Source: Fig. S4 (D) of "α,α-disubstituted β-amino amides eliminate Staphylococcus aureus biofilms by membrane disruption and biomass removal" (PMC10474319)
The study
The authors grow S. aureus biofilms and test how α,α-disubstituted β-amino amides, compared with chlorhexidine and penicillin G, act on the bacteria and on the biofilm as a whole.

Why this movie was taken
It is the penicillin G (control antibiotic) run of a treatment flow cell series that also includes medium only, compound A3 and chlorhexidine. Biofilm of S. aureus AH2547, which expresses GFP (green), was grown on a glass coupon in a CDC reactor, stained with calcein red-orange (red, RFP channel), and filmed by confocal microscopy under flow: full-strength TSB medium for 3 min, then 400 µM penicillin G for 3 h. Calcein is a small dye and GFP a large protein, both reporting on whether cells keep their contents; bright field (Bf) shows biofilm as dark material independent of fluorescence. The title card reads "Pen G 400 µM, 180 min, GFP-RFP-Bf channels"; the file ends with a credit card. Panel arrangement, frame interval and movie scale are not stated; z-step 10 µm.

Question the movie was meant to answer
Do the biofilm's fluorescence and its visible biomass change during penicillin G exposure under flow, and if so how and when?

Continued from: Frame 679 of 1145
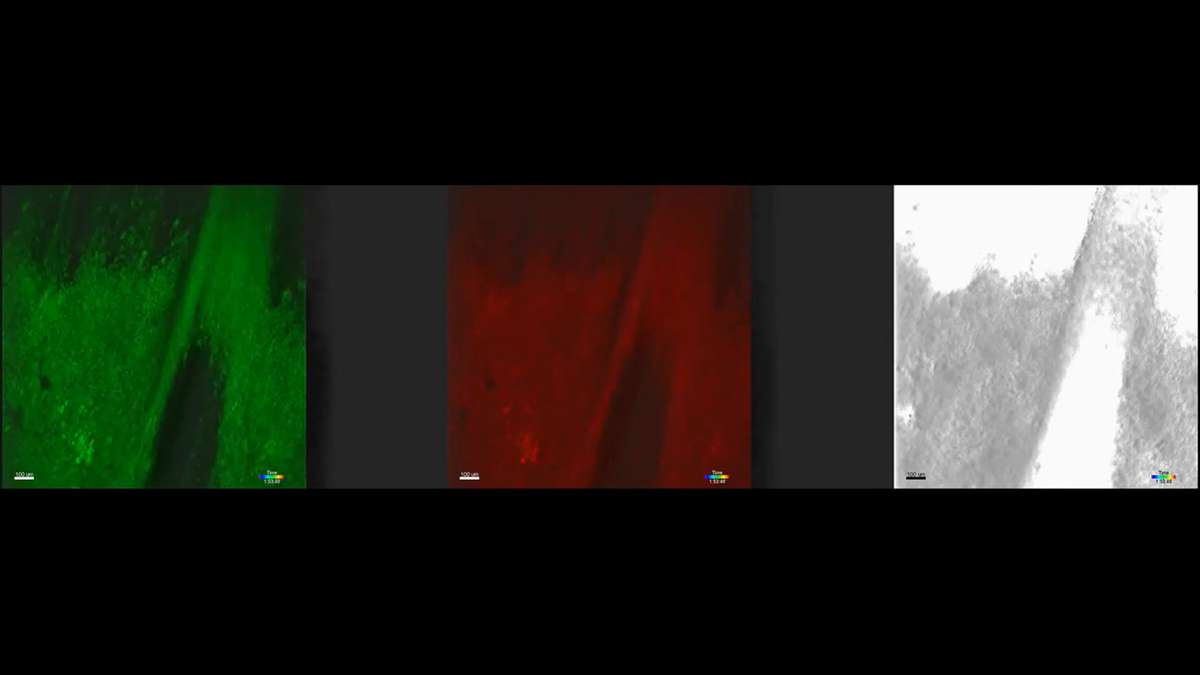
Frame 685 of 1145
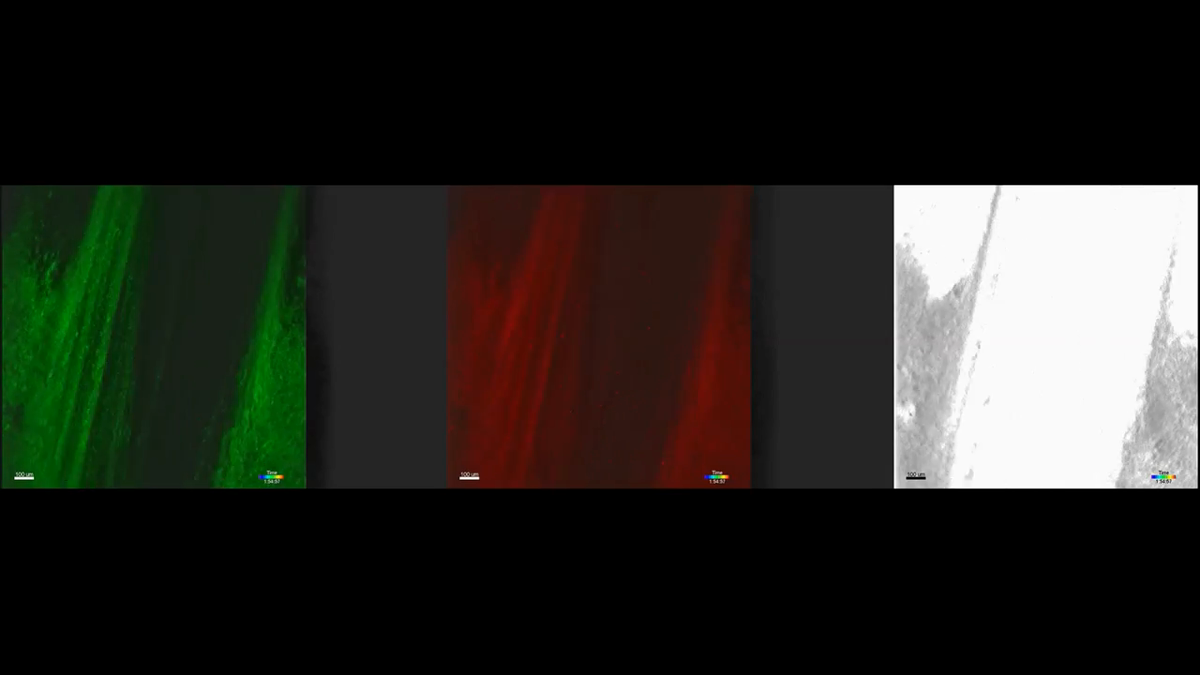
The biofilm sheet now breaks apart: the neck joining the flap to the lawn snaps within about 20 seconds of the clock reading 1 h 53 min 46 s, and the tears merge into one cleared corridor. By 1 h 54 min 57 s that corridor is about 900 µm wide at mid-field, up from about 250 µm when the neck snapped, and cleared glass has doubled from under 40% to about three quarters of the field. Most widening comes from one flank, which retreats about half a millimetre and leaves small fragments; the opposite flank retreats much less, though its tip thins into a strand. Lawn that was still attached beside the tear is now being pulled in.

The retreating edge forms parallel, stretched folds rich in GFP and calcein that obscure the remaining dye-rich cluster, so the matrix is probably sliding or rolling over lawn still attached farther out. Motion during the z-scan could multiply these streaks.

The corridor loses both fluorors and bright-field mass together, so this is cell removal by cohesive and adhesive failure, not in-place lysis. Released tension and greater drag on exposed edges could explain the acceleration; a contribution from penicillin remains unproven.

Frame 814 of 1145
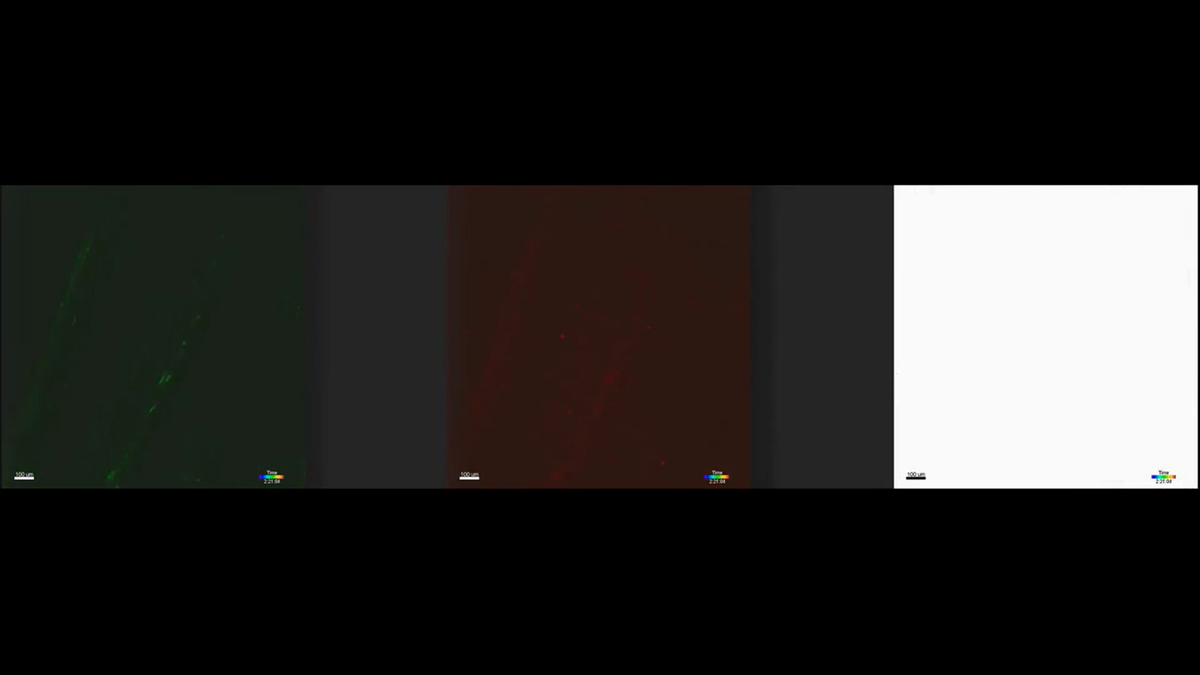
The biofilm detaches almost completely, quickly at first and then as a slow clearing of remnants, ending about 2 h 18 min into nominal penicillin G exposure. Within about two minutes of the neck snapping, bright field is clear over roughly 90% of the view, and after four minutes over about 99%. The lawn farther out on both flanks was therefore probably already loosening.

What remains are flow-aligned strands and clumps at the margins, still carrying GFP and calcein. They shift and fragment until about 2 h 13 min, when the largest vanish within half a minute, in fluorescence and bright field together. They are probably matrix-bound streamers tethered outside the view, which would explain why thinner speckled streaks change place and brighten slightly again near 2 h 20 min.

Both fluorors fall because the cells have left, so their loss here cannot measure lysis or killing. The detached pieces kept their contents while visible and might still hold viable cells. At the same clock time the medium-only lawn still covers its field, so loss on this scale is not the automatic result of flow and fresh TSB. Penicillin-weakened cohesion is a reasonable guess, but differences between coupons and local shear remain possible.

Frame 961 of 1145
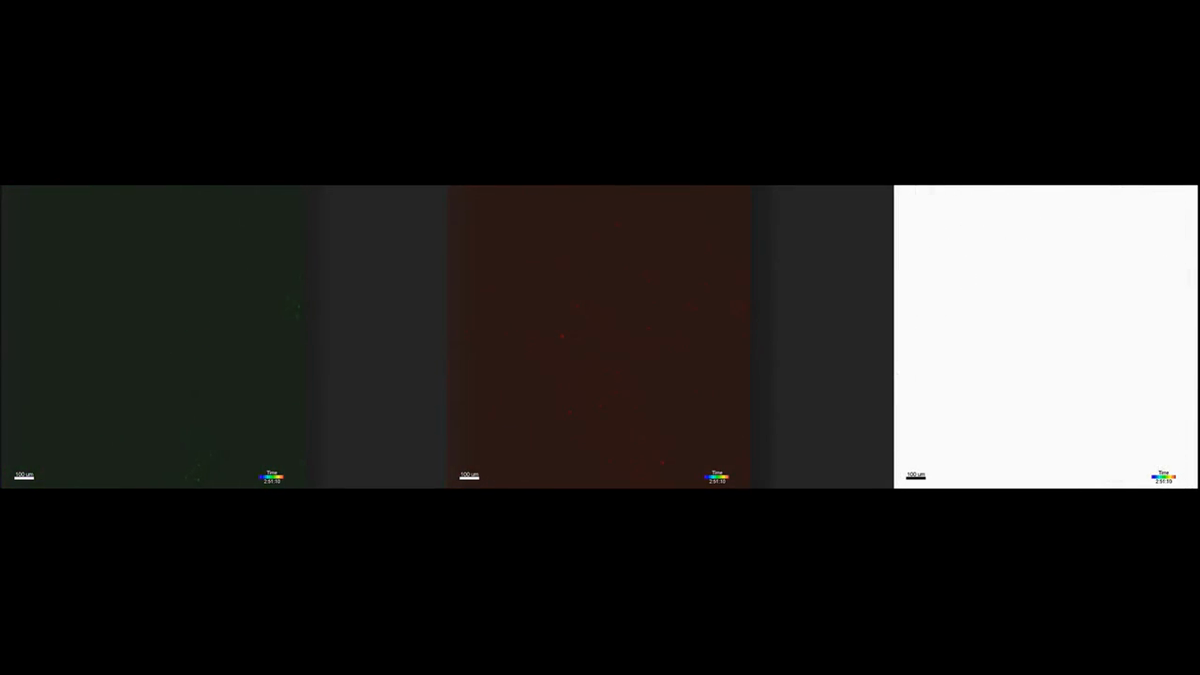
The glass now stays almost bare: the last streamers leave within about five minutes, and no new lawn replaces them through about 2 h 48 min of nominal penicillin G exposure (clock about 2 h 51 min). The flow-aligned strands lose GFP and calcein together by about 2 h 26 min, as expected if the final tethered cells and matrix washed away.

A few calcein specks hold exactly the same positions throughout, as they have since the lawn over them was torn away, so they are fixed to the surface and were probably part of the biofilm's base. They could be firmly anchored cells or small aggregates, but lacking a clear GFP counterpart they might equally be stained debris or cells that have lost GFP.

A different, GFP-bearing residue also stays fixed in two small groups near the field edges. It is very faint, but one group brightens and spreads slightly over this half hour while calcein there does not rise. Surviving cells making new GFP or growing would fit, but so would cells settling there or a small focus change. A couple of other GFP specks appear briefly and vanish, probably passing fragments. Clearance therefore measures detachment, not killing.

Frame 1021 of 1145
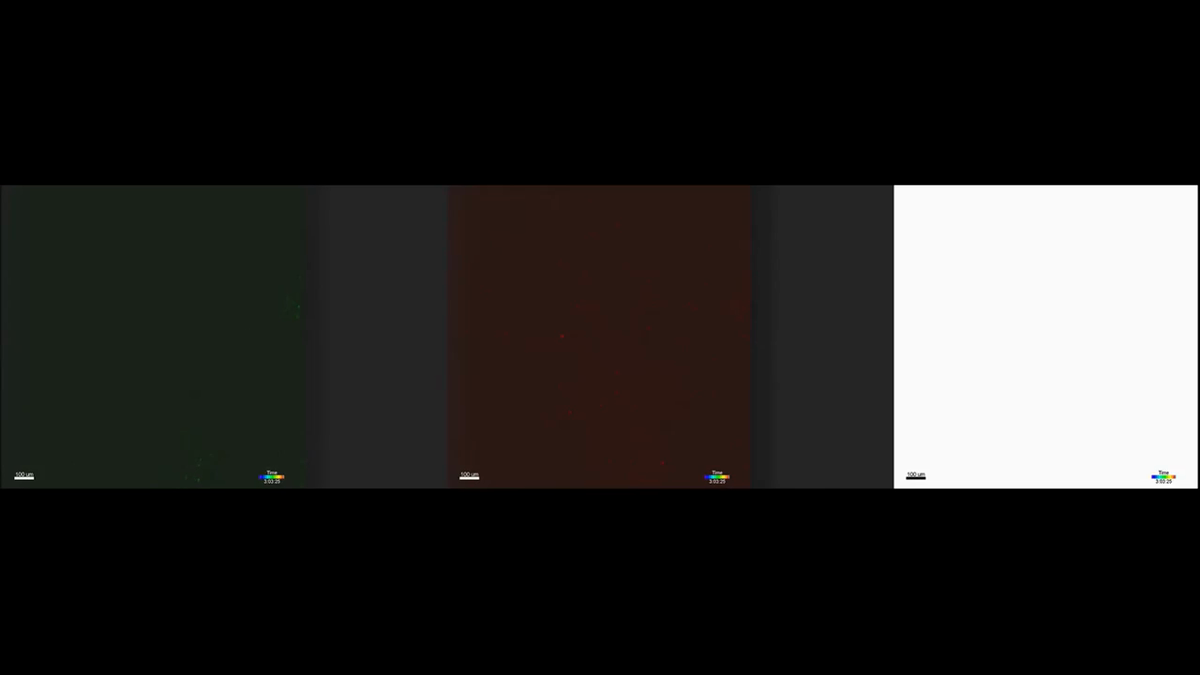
The glass stays essentially bare to the end of the nominal 3 h penicillin G exposure (clock about 3 h 3 min), with no visible rebuilding of biomass and no further loss. The few calcein specks keep the same positions and roughly the same brightness. Whatever holds that dye is firmly anchored and not leaking measurably over these 12 minutes, though this does not show that it is alive.

The faint, fixed GFP residue near the edges also persists and is, if anything, a little brighter than at the start of this interval, without matching gain in calcein. Cells anchored there at least keep their large proteins, and continued GFP synthesis or slow growth is possible; the signal is too weak and too close to the edge of view to tell these from focus or late settling. The brightest calcein speck still lacks a clear GFP counterpart, leaving stained debris or a cell without GFP possible.

Inhibited wall synthesis could keep survivors from dividing, but so could dormancy, or too few cells and too little time. The end state therefore records a detached biofilm, not a sterilised one.

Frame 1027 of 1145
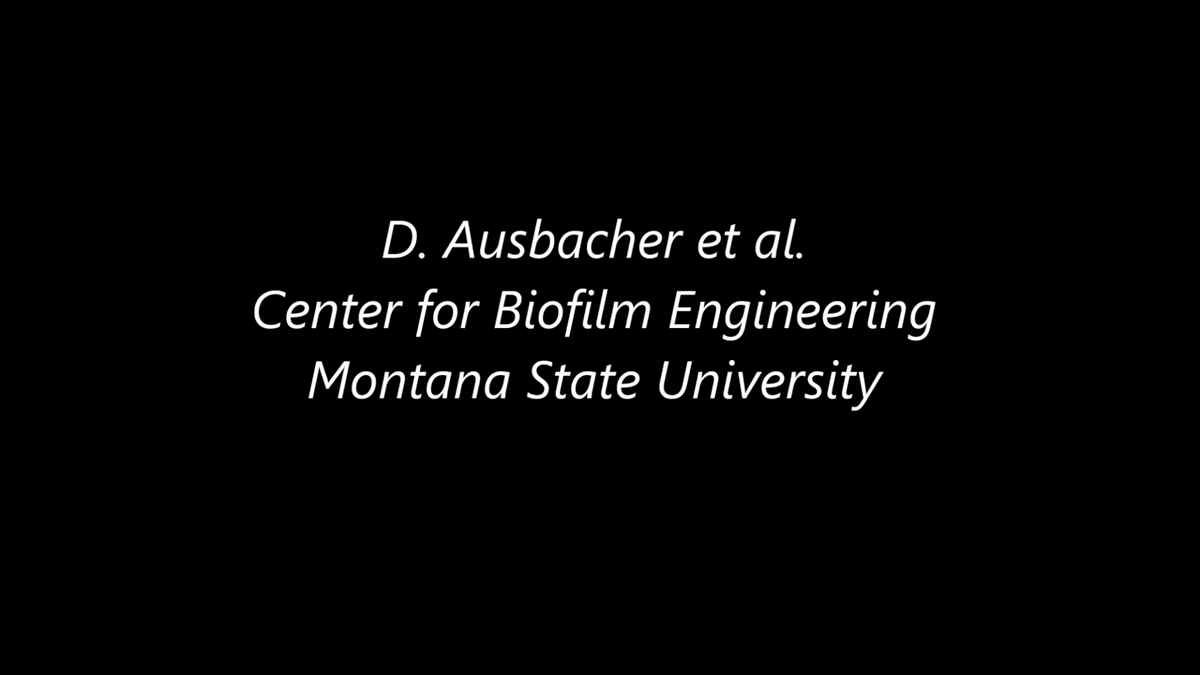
The biofilm is no longer being observed: only the credit card is shown, so its last recorded state is the nearly bare glass at about 3 h 3 min, and the switch says nothing about cells.

Taken as a whole, the lawn first lost calcein gradually while GFP held for about half an hour and then slipped by about a fifth by 1 h 27 min, as the sheet began to creep. It opened at one edge near 1 h 38 min, tore and mostly left by about 1 h 58 min, with remnants gone by about 2 h 26 min. GFP, calcein and bright-field mass fell together, so failed adhesion and cohesion explain the late loss better than lysis in place.

The delay would suit a drug that acts through faulty wall growth. In the medium-only run calcein also fades, falling to about half by 3 h, but the lawn neither creeps nor tears and still covers its field at the end. That makes a penicillin effect on attachment plausible, but it is one biofilm against one, with different starting lawns; replicates and viable counts of detached cells would be needed to show cause or killing.

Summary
The *S. aureus* biofilm is a lawn of cocci held together and to the glass by matrix. Penicillin G blocks cross-linking of new cell wall, so it mainly harms growing cells. All times are clock times, with drug expected from about 3 min. For about an hour and a half the lawn stayed attached, apart from one small detachment just before 1 h. Net of background, calcein fell by nearly half by 1 h 27 min; GFP held for about half an hour and then fell by about a fifth. Gaps narrowed, while the sheet crept about 6 to 12 µm, unevenly, so sliding as well as growth or swelling may explain the narrowing. One edge opened near 1 h 38 min, a calcein-rich cluster was stretched and lost by about 1 h 52 min, and the tears merged at about 1 h 54 min. About 90% of the field was clear by 1 h 56 min. Flow-aligned strands, still fluorescent, were gone by about 2 h 26 min, and the glass stayed almost bare to about 3 h 3 min. Cells and matrix left together, so adhesion and cohesion failed; lysis in place was not the main cause of the late loss.

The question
Yes, both change, but on different schedules. Calcein declines from the first minutes, GFP only after about half an hour, and bright-field mass is largely retained (frames 121 to 550). Both fluorors and biomass then fall together as the sheet tears and leaves (frames 605 to 701), with sparse residue at frames 961 to 1021. The medium-only biofilm also loses calcein (about a third by 1 h 27 min, half by 3 h) and about a tenth of its GFP by 1 h 27 min, so much of the early fading does not need the drug. It does not creep or tear, and still covers its field at 3 h. The contrast in biomass is clear and makes an effect of penicillin G on attachment plausible, but it is one run each, from different starting lawns. Whether cells were killed is not shown; that needs replicates and viability counts.

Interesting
First, the sheet creeps and rearranges before it tears, and a cluster stretches to nearly twice its length before it goes. Weakening of the base under shear is a good guess; whether the drug or autolysis weakens it is open. The earliest dark bands are probably shadows of loose strands, not folds. Side-view imaging with and without drug, at several flow rates, plus matrix-degrading enzymes, could test it.

Second, gaps narrow during nominal drug exposure. Cells may tolerate or destroy penicillin, enlarge without dividing, or simply be carried by the sliding sheet. I am moderately sure of the narrowing, less so of growth. High-resolution cell-size measurements, a fluorescent wall-synthesis label and a β-lactamase assay could separate these.

Third, compact clusters hold their calcein while the lawn fades, and two kinds of residue remain: fixed calcein specks without clear GFP, and faint GFP spots near the edges that brighten slightly in the last half hour or so. The clusters might be slow-growing or simply thicker or more heavily stained; the specks might be debris; the GFP spots might be surviving cells, late settlers or a focus effect. Bleaching controls, growth reporters, and DNA staining and regrowth of the residue would help.

